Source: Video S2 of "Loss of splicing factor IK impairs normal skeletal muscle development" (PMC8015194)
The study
The authors use CRISPR/Cas9 to make zebrafish lacking ik, which encodes a protein that takes part in pre-mRNA splicing, and ask what the gene does in the living embryo. The mutation is a small deletion plus insertion in exon 2 that is predicted to cut the protein short (31 instead of 548 amino acids).

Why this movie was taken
It is part of the basic description of the mutants, comparing the beating heart with that of wild type. Two whole embryos at 3 days post-fertilization lie in one field: wild type above, homozygous ik knock-out below. The view looks like ordinary transmitted light in colour; no fluorescent marker is mentioned, so colours are natural tissue colour and pigment. The file has 369 frames. Frame interval, playback speed and scale are not given, and no clock or scale bar is visible in the frames supplied. Whether the embryos were anaesthetised for this movie is not stated.

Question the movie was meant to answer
How do the heart and its beating compare between wild-type and ik knock-out embryos at this age?

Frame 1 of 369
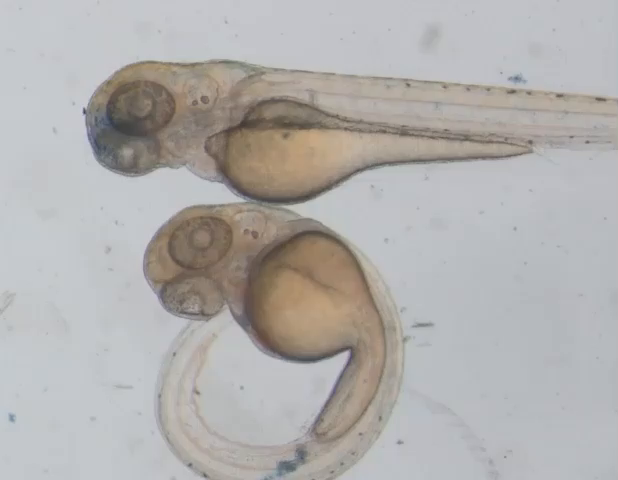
Each embryo relies on a heart of two chambers in series, tucked in the pericardial cavity between the head and the front of the yolk. Normally, pacemaker cells at the inflow end start each beat; the atrium contracts, then the ventricle, and blood goes out to the gills, head and trunk. At this age, small embryos still get much of their oxygen by diffusion, so a poor heart need not kill them. IK is known as a component of the spliceosome, which removes introns before mRNAs are translated. Losing it could impair many tissues at once, including muscle, while maternal product probably carries early development.

The wild type has a straight trunk, a tapering yolk extension and a translucent pericardial bulge under the throat. Its knock-out sibling has formed the same basic parts, including a lensed eye and an ear with two otoliths, so early patterning largely worked. However, its body axis curls ventrally into a loop, its head and eyes are smaller and its yolk remains bulky, suggesting poor growth or yolk use. Its heart region is narrow and hard to resolve between head and yolk. A single frame cannot show beating; the following frames must test rhythm and wall movement.

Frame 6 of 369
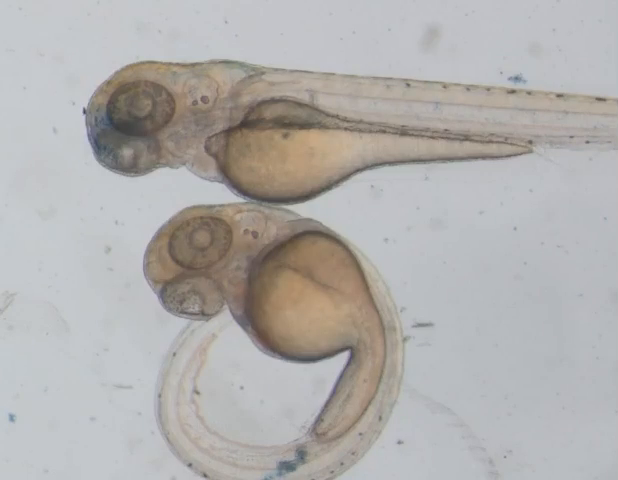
Both hearts are already moving, though neither completes a beat in these six frames. In the wild type, the main chamber inside the pericardial bulge fills with blood and reaches its deepest tint at about frame 6. In the knock-out, the reddish patch between head and yolk behaves as two neighbouring parts: the one next to the ventral pericardial wall deepens while the one nearer the head pales. The picture also sharpens over these frames, but sharpening alone would not push two adjacent regions in opposite directions, so blood shifting between two heart chambers is the likelier reading.

A 3-day zebrafish heart usually beats about two to three times per second. If the movie plays near video rate, six frames would cover only part of one cycle, so nothing can yet be said about rate.

Skeletal muscle is quiet in both embryos. The knock-out's trunk holds its ventral loop without twitching or relaxing, which fits a fixed body curvature better than a passing bend, though anaesthesia cannot be excluded.

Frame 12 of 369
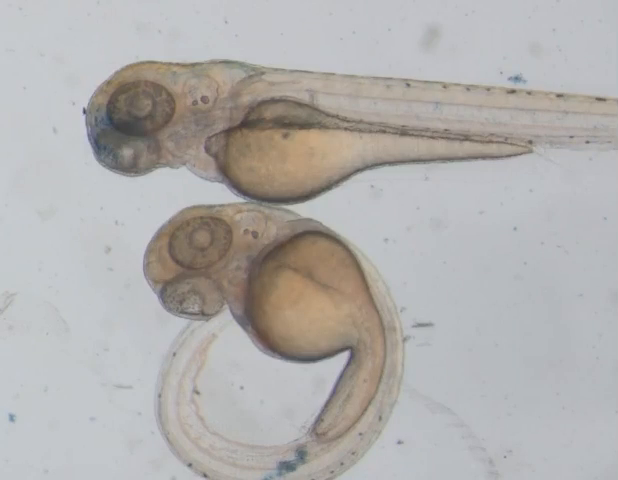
The wild-type heart empties over these frames: its main chamber, full at frame 6, has paled markedly by frame 12. The pericardial outline hardly moves because the heart contracts inside a fluid-filled cavity. The knock-out's heart is at an earlier stage of its own cycle. Its ventral part has begun to pale and the part nearer the head to redden, as expected when blood passes between two chambers in series, although which is atrium and which ventricle cannot be told in this view.

The knock-out's tail still holds its loop, and blood moves inside it. The pinkish, wavy band along the ventral, inner side of the tail is a vessel, probably the caudal vein, because faint grains of blood drift along it from the tail back toward the trunk. Red cells have therefore formed without zygotic IK, perhaps helped by maternal product, and venous return from the tail is working at least to some degree.

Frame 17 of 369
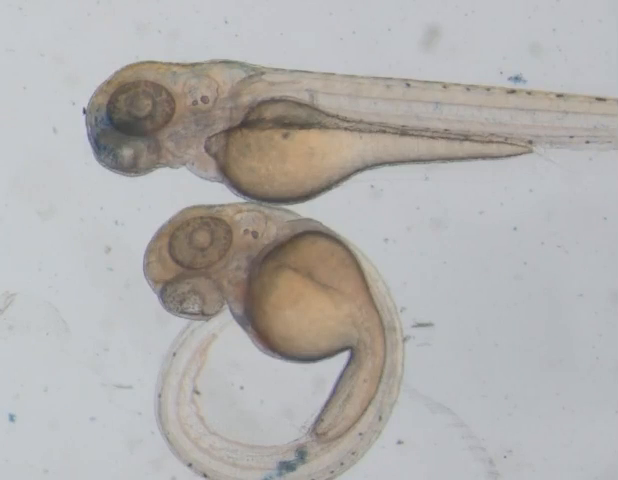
Both hearts have now gone far enough through their cycles for the first comparison. The wild-type chamber was pale at frame 1, full at frame 6 and pale again near frame 12, so one full beat took about 11 frames, and by frame 17 it is refilling. The knock-out has completed only half a cycle since frame 6: its ventral part, full then, is pale now, while the part nearer the head has become red. This first stretch suggests a slower knock-out heart, but one beat is too little to fix a rate.

The two parts of the knock-out's heart alternate instead of darkening together. That fits two chambers that contract in turn, so its pacemaker activity and conduction between chambers appear to work in outline.

The two embryos share one bath, so temperature or anaesthetic would act on both and would not by itself separate their rates. The knock-out's ventral curl remains fixed, and neither trunk twitches.

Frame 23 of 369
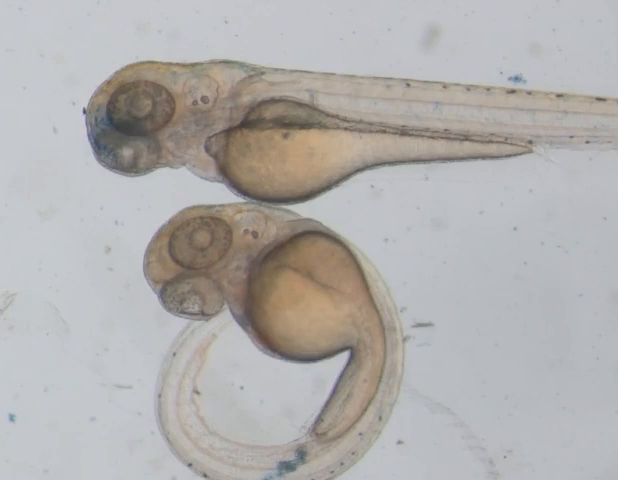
Both hearts keep beating, the knock-out's more slowly. Within these six frames the wild-type chamber fills, peaks near frame 20 and pales again by frame 23, ending its second cycle. In the knock-out, blood shifts from the part nearer the head to the ventral part, which is full again at about frame 22, some 16 frames after its previous filling, against about 11 to 14 for the wild type. Both trunks stay still and the knock-out's curl is unchanged.

The eyes add something about development. The retinal pigment epithelium is usually nearly black by 3 days, yet it is translucent enough in both embryos to show the lens. Because the wild type shares this, a pigment blocker such as PTU, often used for imaging, is a likely cause, though the background does not mention it. The knock-out's eyes are slightly paler still, with scattered granules in the far one, which could reflect delayed or reduced pigment cell maturation, but eye angle and lighting also contribute.

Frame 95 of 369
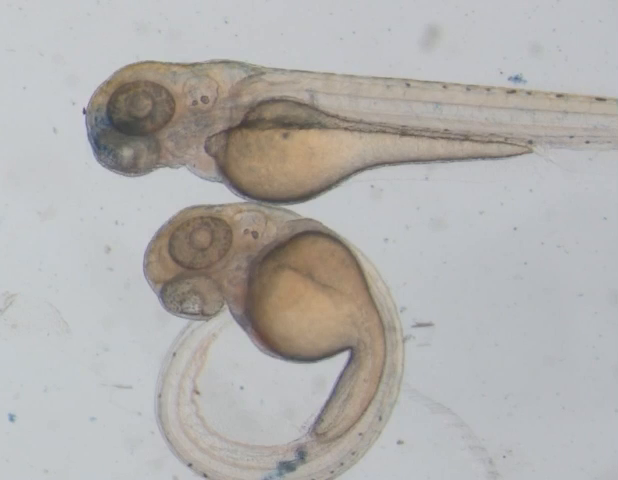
Both hearts beat regularly over this longer stretch, and the knock-out's is clearly slower. The wild-type heart completes about six beats while the knock-out's completes about five, that is, one beat per 12 frames against one per 14 to 15. No pause or dropped beat appears in either. In the knock-out the ventral part of the heart and the part nearer the head keep alternating, so every beat still involves both chambers.

Blood circulates in both embryos. In the wild type, cells move tailward along the line of the dorsal aorta and return along the caudal vein. In the knock-out's loop, cells also run toward the tail tip along the outer, dorsal vessel and back along the wavy inner one, so its heart drives a complete circuit. A dark red streak along the front of the yolk stays in place and may be blood in the cardiac inflow.

The knock-out lacks a large, fluid-swollen pericardium, which often develops in zebrafish with failing hearts. That agrees with a working pump, although oedema can appear later.

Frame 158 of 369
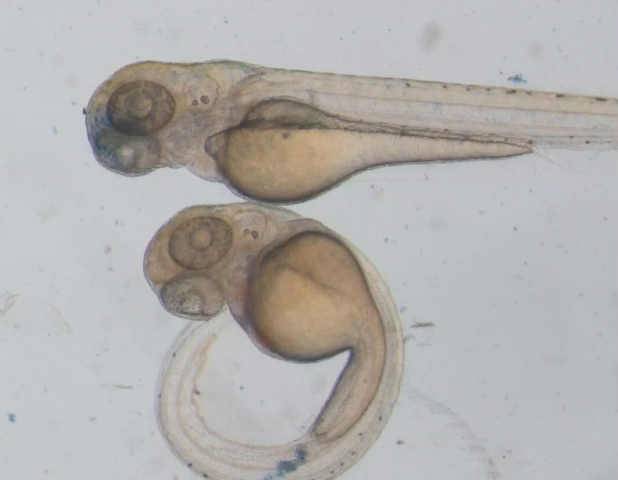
Both hearts go on at the same pace: about five beats for the wild type and a little over four for the knock-out in this stretch. The knock-out's reddish patch is its beating heart. It looks more compact when blood fills mainly one chamber and more diffuse when blood is passing between them, as at frame 158. That explains its changing look without any gain or loss of blood.

The wild-type chamber is fairly pale at frame 158, as it also was at frame 95, because both frames fall outside its full phase. Neither pericardium has swollen, so no fluid build-up is visible.

Blood keeps returning toward the trunk through the wavy inner vessel of the knock-out's tail loop. The slower heart therefore still sustains venous flow, though a tail with poorer flow than normal is not excluded.

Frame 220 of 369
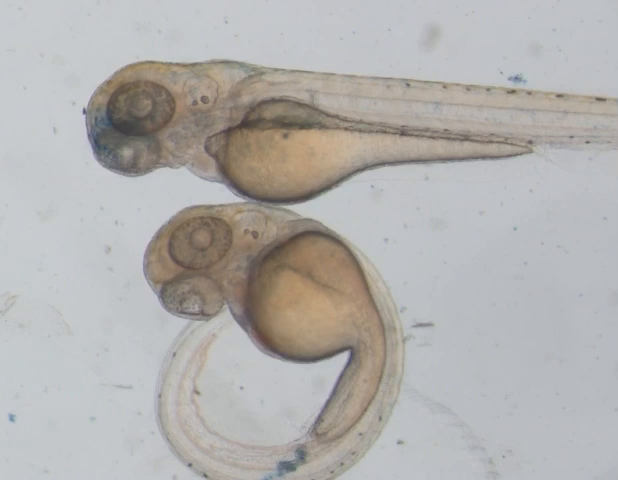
Neither heart has changed its rhythm. Over these frames the wild type adds about five beats and the knock-out a little over four. The wild-type chamber is nearly full at frame 220, so its deeper tint is one phase of a beat. In the knock-out the blood lies mostly in the part of the heart nearer the head, while the ventral part is pale.

A rate about one-fifth lower, kept beat after beat, points to slower pacing more than to failed conduction, because both chambers still alternate. Faulty splicing of transcripts for ion channels or metabolic enzymes in the pacemaker cells is one possible cause. A general delay is another: in normal zebrafish the rate rises from about 137 beats per minute at 48 hours to 171 at 72 hours (PMC13262856), so a younger-stage heart would also be slower. This view cannot separate them.

Neither pericardium has swollen, and the knock-out's ventral curl has not relaxed.

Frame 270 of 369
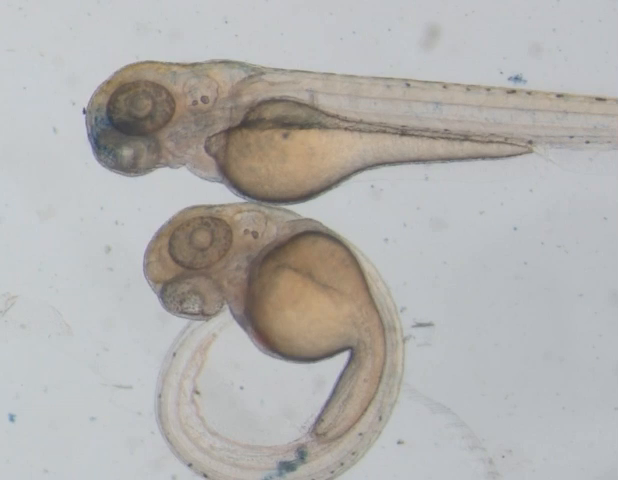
Both hearts continue to beat steadily, about four times in the wild type and three to four times in the knock-out over this stretch. The wild-type pericardial bulge keeps its size while the chamber inside fills and empties. In the knock-out, blood is passing between the two parts of the heart at frame 270, so neither looks strongly filled.

A separate, darker red streak persists low along the front margin of the yolk, beyond the beating part. In zebrafish of this age, the common cardinal veins carry blood across the yolk to the heart's inflow, so venous blood is a reasonable reading of its position. It neither pulses with the beat nor shows cells moving along it. Blood may be lingering there before a slow heart, but a vessel steadily refilled and seen edge-on could look equally constant.

The ventral curl has not relaxed, and neither trunk has visibly changed posture.

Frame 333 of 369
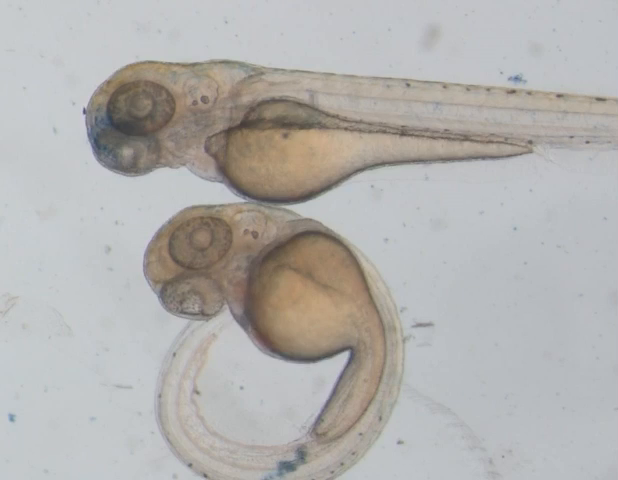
Both hearts beat on without a pause, about five times in the wild type and a little over four times in the knock-out. At frame 333 the wild-type chamber is at its palest, just emptied. In the knock-out the ventral part of the heart is emptied too, while the part nearer the head holds the blood, so the patch has shifted rather than faded. Cells keep returning along the inner vessel of its tail loop, which rules out a stagnant circulation.

The knock-out's tissues remain translucent. In another zebrafish splicing mutant, sart1, forebrain necrosis is the earliest defect, followed by small head and eyes and a reduced heartbeat (PMC7690441). No obvious opacity is visible in this slightly small head, so widespread necrosis looks unlikely at this moment, but earlier or scattered cell death would not be seen here and slow growth could equally explain the size. The ventral curl is unchanged.

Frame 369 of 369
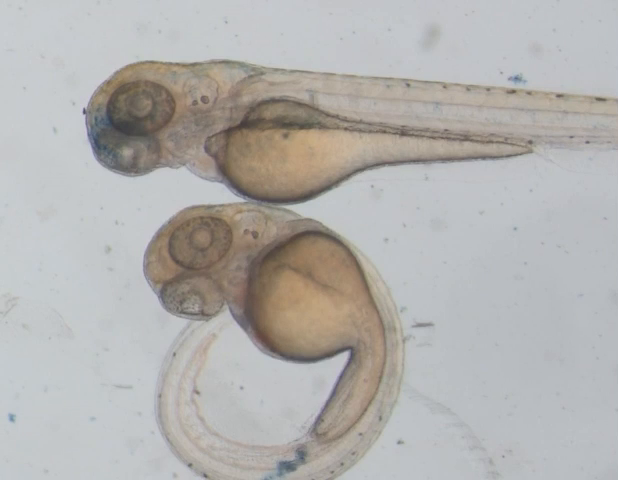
Both hearts end the movie beating as they began. In this last stretch the wild type makes about three beats and the knock-out two to three. At frame 369 the wild-type chamber is again just emptied; in the knock-out, blood has moved from the part nearer the head into the ventral part. Its heart is therefore slower, regular and still driving blood round the tail loop. The swing in tint at its chambers does not shrink over the movie, so it shows no sign of tiring.

The strength of the two beats cannot be ranked from the size of these swings, because the knock-out's heart is partly hidden between head and yolk.

The knock-out's other defects are in whole-body form: a fixed ventral curl, slightly small head and bulky yolk. That breadth fits a splicing factor needed in many tissues. The slow heartbeat could come from faulty splicing in the heart itself or from generally delayed growth.

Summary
Both hearts beat steadily throughout, the knock-out's more slowly. The wild-type heart completes about 31 beats in 369 frames, one per 11.9 frames, as its main chamber fills and pales inside a nearly fixed pericardial outline. The knock-out's heart completes about 25 to 26, one per 14.5 frames, without a pause. Its reddish patch between head and yolk is two neighbouring parts that fill in turn, about half a beat apart, as expected of atrium and ventricle. Its rate is about 18% lower. At an assumed 25–30 frames per second the rates would be about 125–150 and 105–125 beats per minute.

Blood circulates in both embryos. In each, cells run tailward along a dorsal vessel and return along a ventral one, so the knock-out's slower heart still drives a circuit round its curled tail. The swing in tint at its chambers does not weaken from start to end. Its ventral curl, slightly small head and bulky yolk persist from frame 1 to 369.

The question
The movie answers this for rate and rhythm. The knock-out's heart is slower (about 0.82 of the wild-type rate) but regular, with both chambers still alternating. The embryos share one bath, so temperature or anaesthetic would affect both. In the same study's 2-day movie the knock-out also beats more slowly, about 49 times to the wild type's 64. Each movie shows only one embryo per genotype.

The rate in real time is unknown because the frame interval is not given. Strength and volume per beat remain open: the tint swings less in the knock-out, but its heart is partly hidden between head and yolk.

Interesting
1. The knock-out's heart is slow yet regular. Pacemaker cells may fire more slowly because transcripts they need are misspliced, or the whole embryo may be delayed, since normal heart rate rises from 48 to 72 hours (PMC13262856). The lower rate is clear in this pair; its cause is a guess. Comparing with stage-matched wild types, pacing the atrium and restoring ik only in heart muscle would separate these.

2. Behind the yolk extension, venous blood in the knock-out seems to return at roughly half the wild-type speed, and a dark red streak at the front of its yolk neither pulses nor visibly moves. Weak pumping with blood lingering at the inflow could explain both, but the vessel stretches differ and the streak may be a steadily refilled vein. Confidence is low. Fast imaging of labelled red cells and heart muscle would test it.

3. The knock-out's body curls ventrally, yet its ear has two otoliths. In other zebrafish mutants, ventral curvature follows defective cilia or loss of Reissner fibre, the thread in the spinal canal (PMC6089837). The curl is certain, but this cause is a guess, and unequal muscle or notochord growth could also produce it. Imaging cilia and the fibre, then restoring ik mRNA, would test it.

4. The knock-out has slightly smaller, paler eyes and a bulky yolk. Its near eye is only about 5% smaller in diameter, and eye angle affects the pigment. General delay could explain both, or retinal cells could be especially sensitive to IK loss. Comparing stage-matched siblings for dividing and dying cells and for pigment markers, with rescue by ik mRNA, would help.

